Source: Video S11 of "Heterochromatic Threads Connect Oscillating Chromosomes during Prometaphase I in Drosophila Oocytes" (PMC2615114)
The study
The authors image living and fixed Drosophila melanogaster oocytes in meiosis I to study how homologous chromosomes that have not recombined (achiasmate) behave on the spindle before metaphase arrest. Chromosome 4 is always achiasmate; the X pair is made achiasmate with inversion-bearing X chromosomes.

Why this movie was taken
Most of the live imaging used the balancer FM7, which has rearranged heterochromatin. This oocyte is In(1)dl-49/X, whose single euchromatic inversion greatly reduces X exchange, and serves as a comparison. An approximately stage 13 oocyte was dissected, injected and filmed in prometaphase at 23-24°C. Green is DNA (OliGreen); red is spindle microtubules (rhodamine-conjugated tubulin). Single panel; confocal maximum projections of 10 planes 1 µm apart. The methods give about 40 s between stacks; the printed clock runs from 0.00 to 13.66 min over 16 frames, so spacing may differ here. No scale bar. The recombined autosomes form the main chromosomal mass; the fourth chromosomes are small and dim.

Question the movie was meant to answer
How are the X chromosomes positioned relative to each other, the main mass and the two spindle halves over time, when neither X is FM7?

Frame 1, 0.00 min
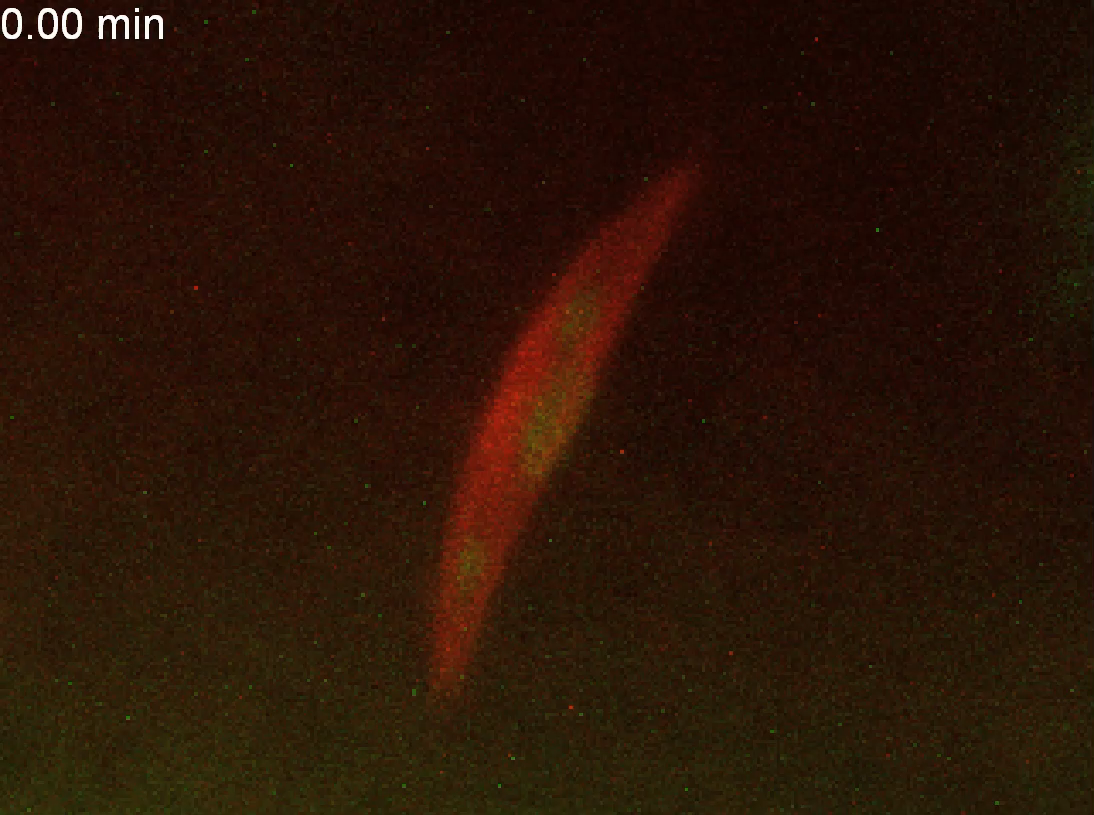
The Drosophila oocyte builds its meiosis I spindle without centrosomes: its chromosomes gather microtubules, and motors and crosslinkers bundle these into tapered poles. Recombined autosomes are held as bivalents by chiasmata and sister cohesion, so pulling homologous kinetochores toward opposite poles creates tension that keeps them near the middle. The X chromosomes here rarely exchange and the fourths never do, so they must co-orient another way. Other work implicates heterochromatic pairing, and fine DNA threads have been seen linking achiasmate homologs. The movie asks whether X chromosomes without FM7's rearranged heterochromatin hold fixed places or move between spindle halves.

At this moment the oocyte already has a bipolar spindle, with rhodamine-tubulin filling a long, slightly bowed body that narrows at both ends. The autosomes probably make up the large OliGreen mass near mid-spindle, along the inner side of the bow. Two smaller DNA bodies lie on opposite sides of it, most likely the two X chromosomes, already separated toward opposite poles. They are unequally placed: one sits close to the autosomes, the other well out toward its pole. The nearer body carries clearly more OliGreen signal than the outlying one, so part of an autosome may overlap that X. The fourths cannot be identified confidently, and no thread is resolved between the Xs, though such threads are often too faint for a DNA dye (PMC3154956). One frame cannot show whether this arrangement is stable.

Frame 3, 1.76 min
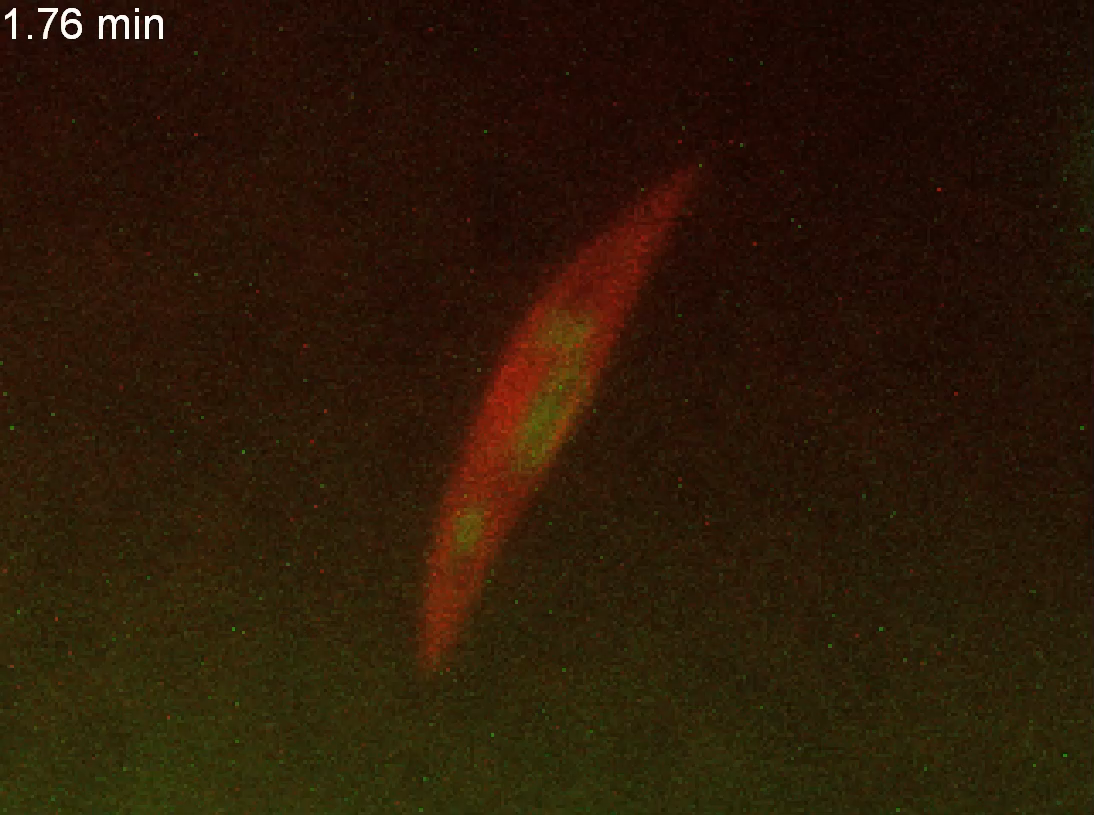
The X chromosomes are moving back toward each other while staying in opposite spindle halves. Both steps of this interval show it: the outlying X moves inward from its pole, the other draws closer to the autosomes, and the gap between them shrinks by nearly a fifth. The spindle looks only a few percent shorter, so shortening alone probably does not explain this. Tilt could contribute, since the projection flattens depth.

With no chiasma to balance poleward pull, each X's position presumably reflects a shifting contest. Kinetochore microtubules draw it poleward, while the chromokinesin-like NOD pushes chromosome arms toward the middle (PMC3154956). A heterochromatic tether could also pull the two Xs together, but no thread is resolved on the outlying side.

On the other side, the nearer X has closed up against the autosomes, and the DNA there broadens across the spindle into two parts, one bulging toward the outer side of the bow. Together they carry nearly twice the outlying X's OliGreen signal, so this end probably holds the X lying beside the tip of an autosomal bivalent. The main autosomal mass keeps its place, as expected for chiasma-held bivalents.

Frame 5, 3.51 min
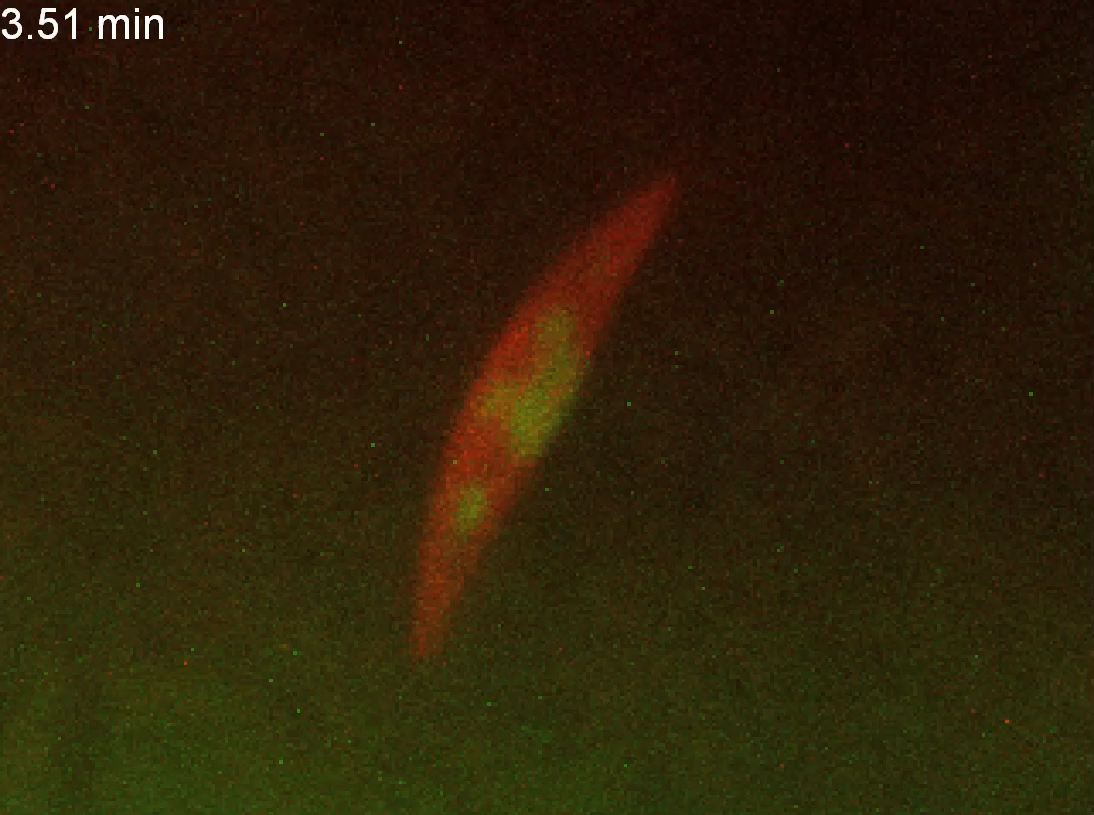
The X chromosome that sat by the autosomes is travelling toward its partner along the outer edge of the spindle and has reached the midzone. Its bulge at the far end of the autosomal mass slides step by step along the outer side of the bow, until at 3.51 min it stands out as a lobe level with mid-spindle. It covers roughly 8% of the spindle's length per frame interval of 0.88 min, and the distance between the Xs halves, while the spindle shortens only by about 3%. The lobe carries about as much OliGreen signal as the outlying X, which supports its being the homolog. It advances along the spindle while staying at the same outer edge, so rolling of the spindle alone would not explain it. Where it overlaps the autosomes its outline is lost, so the identification is probable rather than certain.

The outlying X moves a little farther from its pole in the first step and then holds still. One X therefore does most of the travelling, which fits separate forces on each chromosome better than one tether reeling both in equally, though it does not exclude a tether. Detachment from the first pole, NOD pushing on the arms, or capture by microtubules from the other pole could each drive it.

A smaller lobe remains at the end of the mass the X has left, probably the tip of an autosomal bivalent that had lain beside it.

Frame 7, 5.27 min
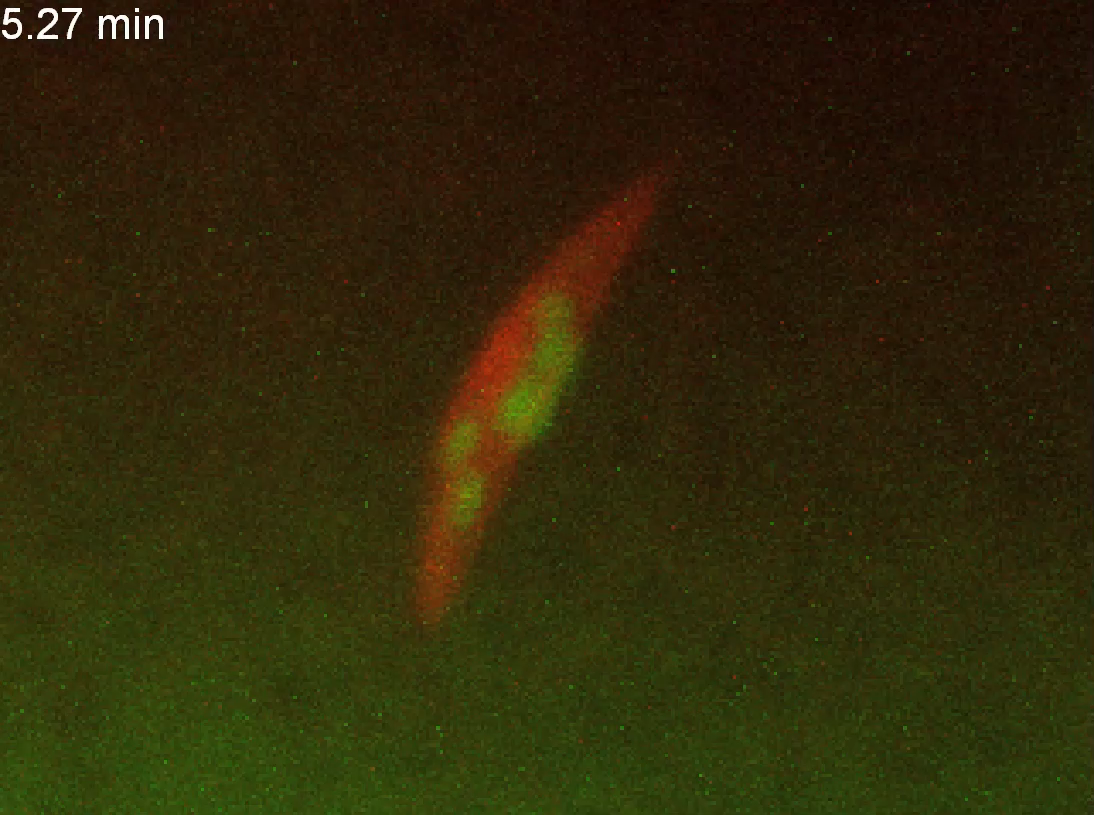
The travelling X has crossed the midzone, so the two Xs now occupy the same spindle half. It keeps advancing along the outer edge at nearly the same pace as before, its connection to the autosomes thins to a short bridge, and by 5.27 min it stands free between the autosomal mass and the outlying X. The outlying X keeps nearly the same distance from the autosomes, yet the separation between the Xs falls by more than half. The spindle shortens by about 8%, mostly in the second step, too little to explain this.

The freed body matches the outlying X in both size and OliGreen signal and is far too large for a fourth, so it is most likely the other X. A chiasma-held bivalent would less readily leave the mass. The lobe at the opposite end of the mass stays attached and keeps its place, as expected if it is autosomal.

Movement through the midzone means that poleward pull from the first pole no longer holds this X. Its kinetochore may have been captured by microtubules from the second pole, or a heterochromatic tether may be drawing the homologs together. No thread is resolved, but threads of this kind often fall below what a DNA dye can show (PMC3154956), so their approach cannot distinguish these.

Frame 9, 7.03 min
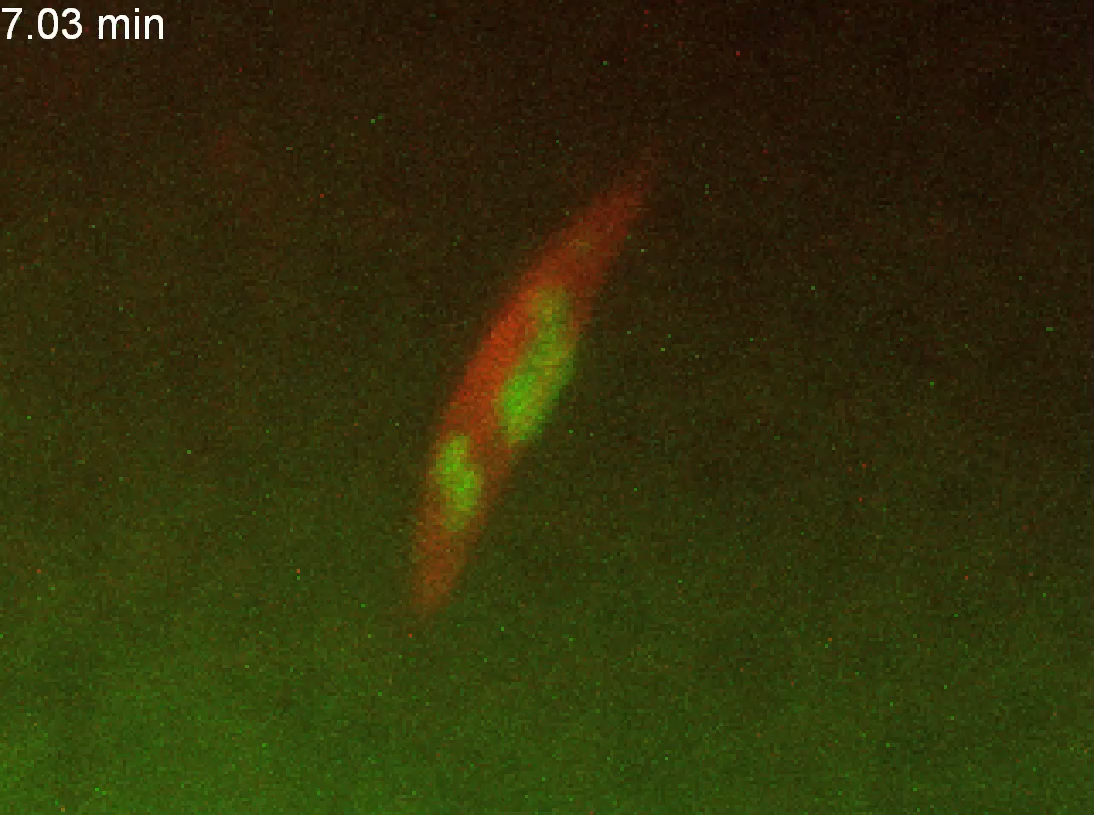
The two X chromosomes have now come together in the same spindle half, apart from the autosomes. The X that crossed the midzone keeps moving poleward until its OliGreen signal first touches and then runs into its partner's, making one elongated, two-lobed body with nearly equal lobes. The partner holds nearly the same distance from the autosomes, and the spindle shortens only by about 5%, so one X still does most of the travelling. Projection could make Xs at different depths appear joined.

The opposite-end lobe remains continuous with the main mass, as expected for an autosomal bivalent. Beyond it, toward that pole, a very small and faint DNA patch is now discernible in both frames of this interval. Its size and dimness fit a fourth chromosome, though it is close to the detection limit.

If the pair is identified correctly, both Xs may be attached to microtubules from the same pole, an arrangement that would missegregate them if it persisted. Prometaphase leaves time to correct it: in other oocytes achiasmate chromosomes move dynamically on the spindle before they biorient (PMC4207608). Renewed heterochromatic association could help the homologs reorient toward opposite poles, but contact alone does not show pairing, and kinetochore attachments are not visible.

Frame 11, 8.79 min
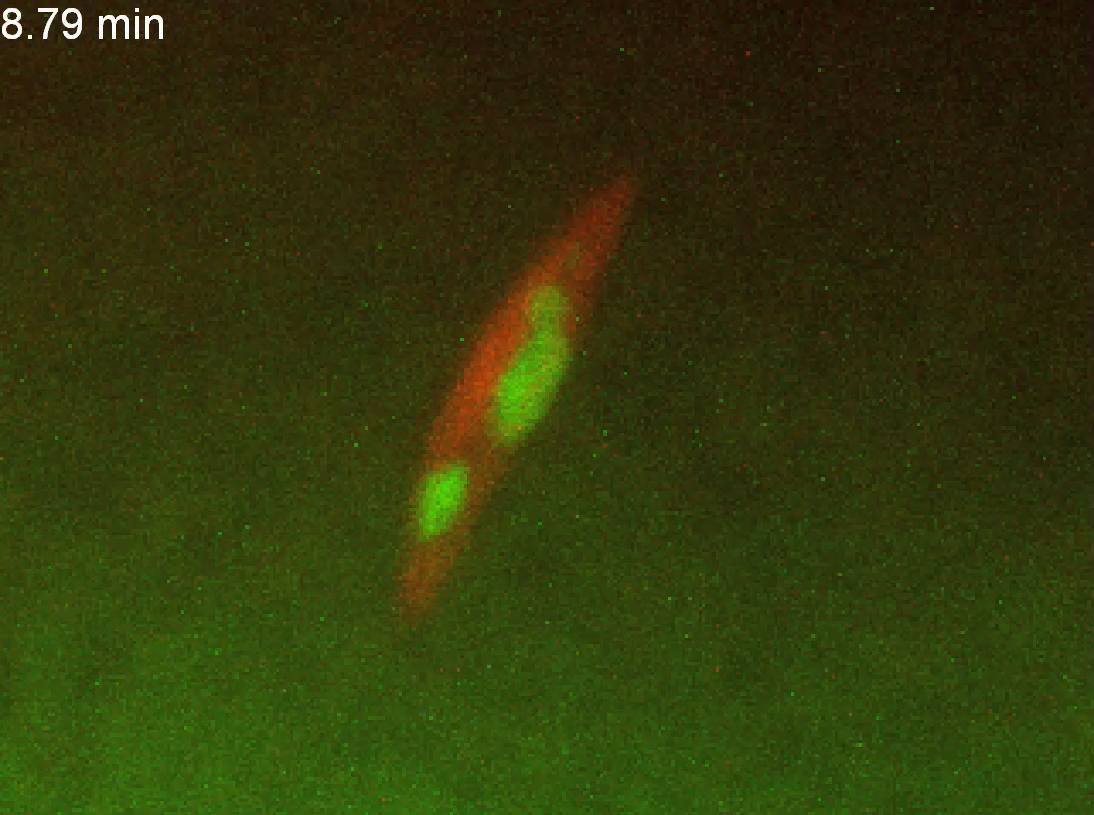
The two X chromosomes now lie so close together that they form one compact body, still in the same spindle half and clear of the autosomes. Their two OliGreen lobes lose the notch between them, and a faint poleward extension disappears as the body becomes shorter and brighter. The body holds about 40% of the autosomes' signal, roughly three times the share of one X alone, so both Xs are probably still in it. The autosomes also brighten, as OliGreen signal rises overall, and two Xs stacked in depth would look the same.

The pair also moves poleward together, widening its distance from the autosomes by a fifth or more, mostly in the second step. The spindle straightens over this interval but does not shorten, so the pair is moving along the spindle. This shared movement fits both kinetochores being pulled toward the same pole, or a paired unit moving as one; attachments and heterochromatic contacts remain unseen.

In the other half, the lobe on the autosomal mass is more clearly necked but stays connected, still most simply an autosomal bivalent under tension. The faint DNA patch beyond it persists, lying a little nearer the lobe than before, which makes a fourth chromosome more plausible.

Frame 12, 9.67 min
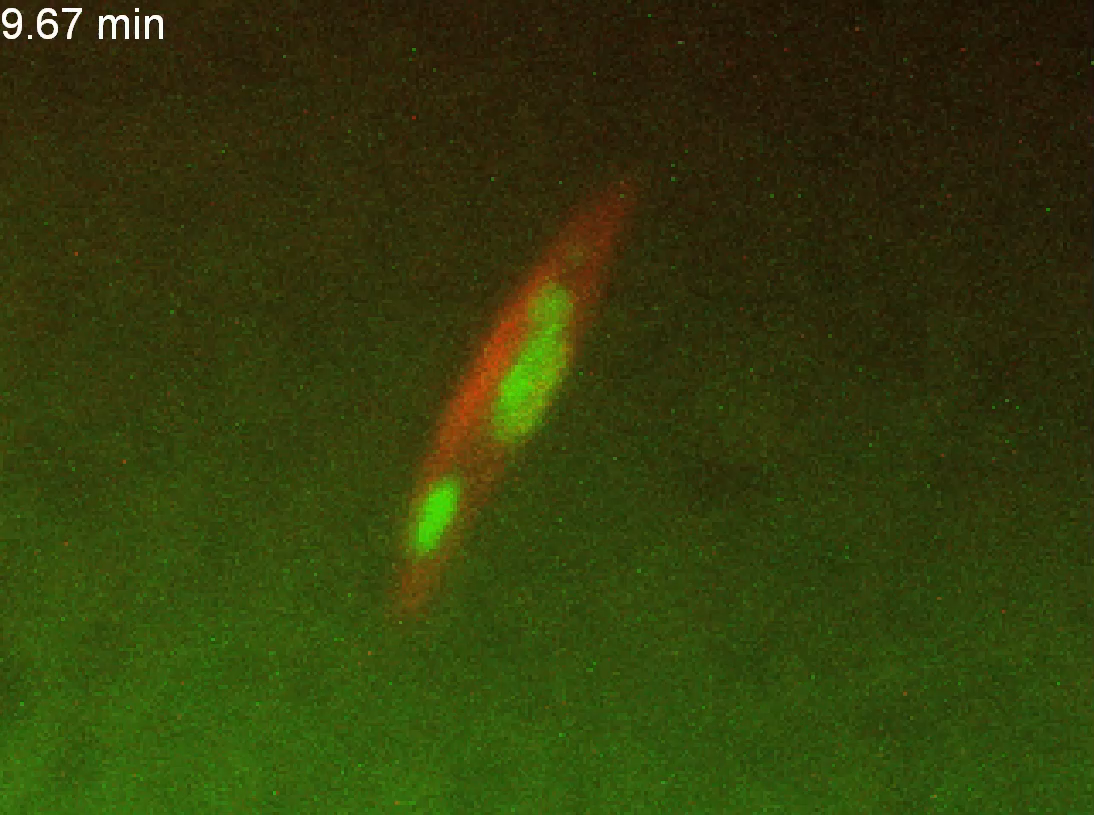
The two X chromosomes, still together as one body, are being drawn further toward their shared pole. Their distance from the autosomal mass grows by roughly an eighth in under a minute, while the spindle shortens only by a few percent. This is therefore movement along the spindle, continuing the poleward step just before it at about the same pace. Poleward pull on kinetochores is apparently outweighing NOD's push on the arms. If both Xs are in this body, both are probably attached to the same pole, or one is towing a paired partner.

The body also becomes narrower and aligned with the spindle axis, as a chromosome pulled from one end would. It gains brightness as it narrows, but its total OliGreen signal does not rise relative to the autosomes, which brighten too. Closer packing or fuller overlap of the Xs is therefore likelier than any gain of DNA.

The autosomal lobe in the other half stays connected across a neck that hardly changes. The faint DNA patch beyond it persists in nearly the same place, making a fourth chromosome more plausible, though still unconfirmed.

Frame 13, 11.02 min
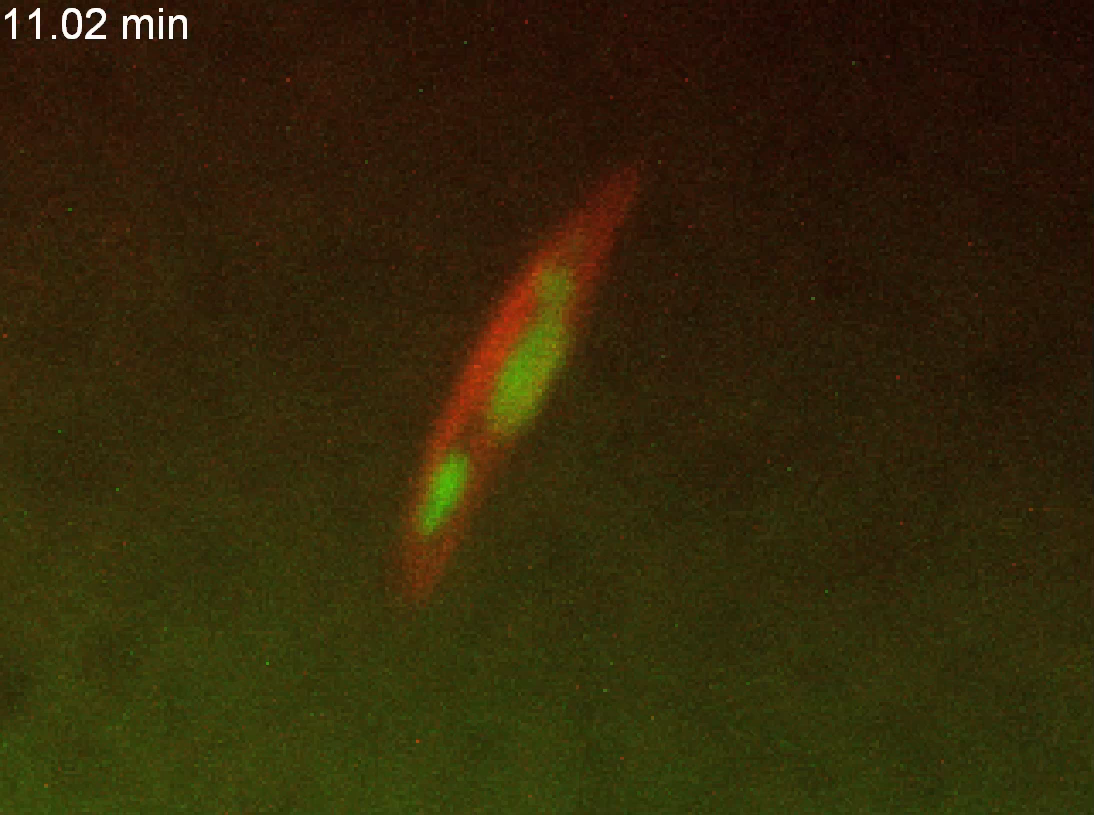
The paired X chromosomes have reversed direction and are moving back toward the autosomes, still as one body in the same spindle half. Their distance from the main mass falls by roughly a tenth, undoing about the whole of the preceding poleward step, while spindle length hardly changes. The X body's gain on its own pole is small; the narrowing gap to the autosomes is the firmer evidence. Poleward pull has probably weakened or been overtaken by NOD's push on the arms. A reversal like this fits attachments that are not settled, as expected without balanced tension, though attachments remain unseen.

The X body is slightly longer and tapers poleward, perhaps because the two Xs overlap less, but no notch shows that they are separating.

In the other half, the lobe now hangs from the main mass by a thinner, still visible neck, narrowed by nearly a third. A stretched autosomal bivalent remains likeliest. The faint patch beyond it no longer stands as an isolated spot; weak OliGreen signal instead trails from the lobe toward that pole. This may be the possible fourth chromosome drawing in toward the lobe, or a strand stretched between them, but the signal has dimmed overall and cannot decide.

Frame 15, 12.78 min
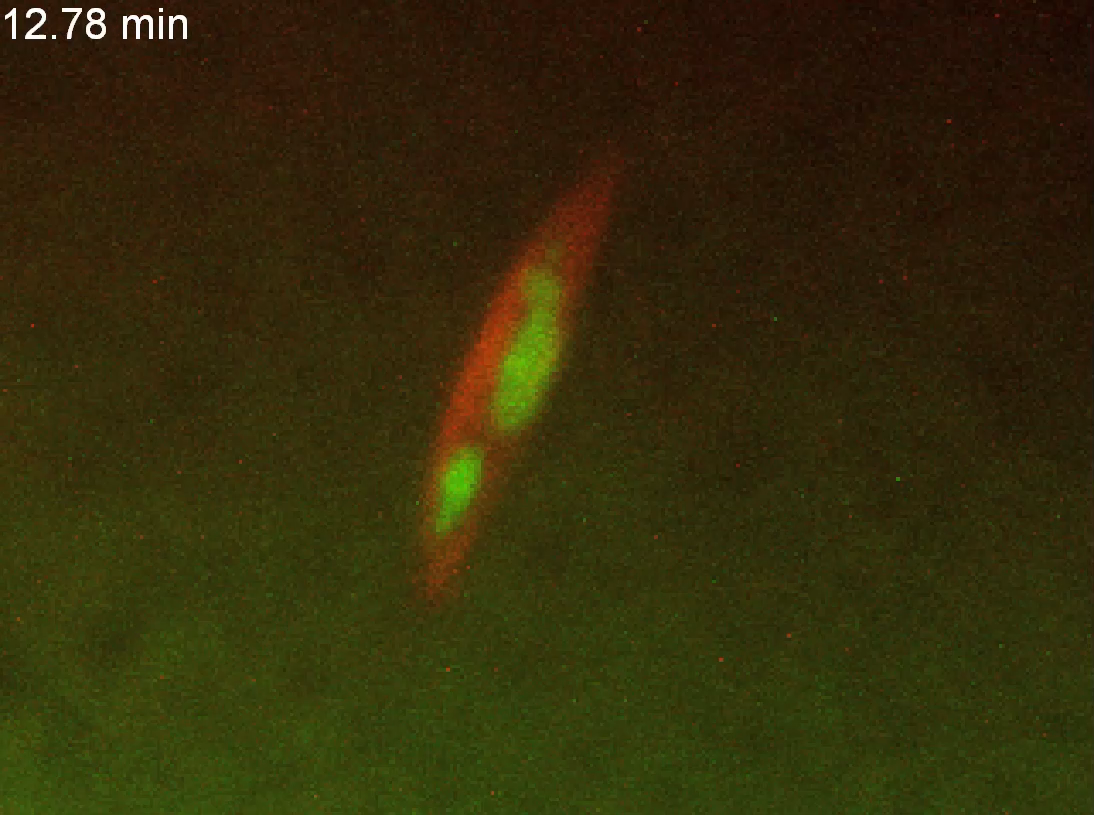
The two X chromosomes stay together in the same spindle half, and their return toward the autosomes slows to a halt. Their single body draws about 7% nearer to the main mass in the first step and then keeps that distance. Poleward kinetochore pull and NOD's push on the arms are probably close to balanced for now. The whole spindle pivots by about five degrees with its chromosomes, so most of the X body's sideways shift is not movement along microtubules. The body is now broader on its autosomal side and tapers poleward, which could reflect centromeres leading toward the pole with arms trailing, although centromeres are not marked.

In the other half, the autosomal lobe draws back by roughly a tenth and its neck thickens. Such elastic recoil fits a chiasma-held bivalent whose tension has eased, though rolling of the spindle could foreshorten it. The faint OliGreen signal poleward of this lobe follows it inward: it merges with the lobe's tip as a short tail, then shows as a small knot close against it. If this is a fourth chromosome, it has moved in almost to the autosomes.

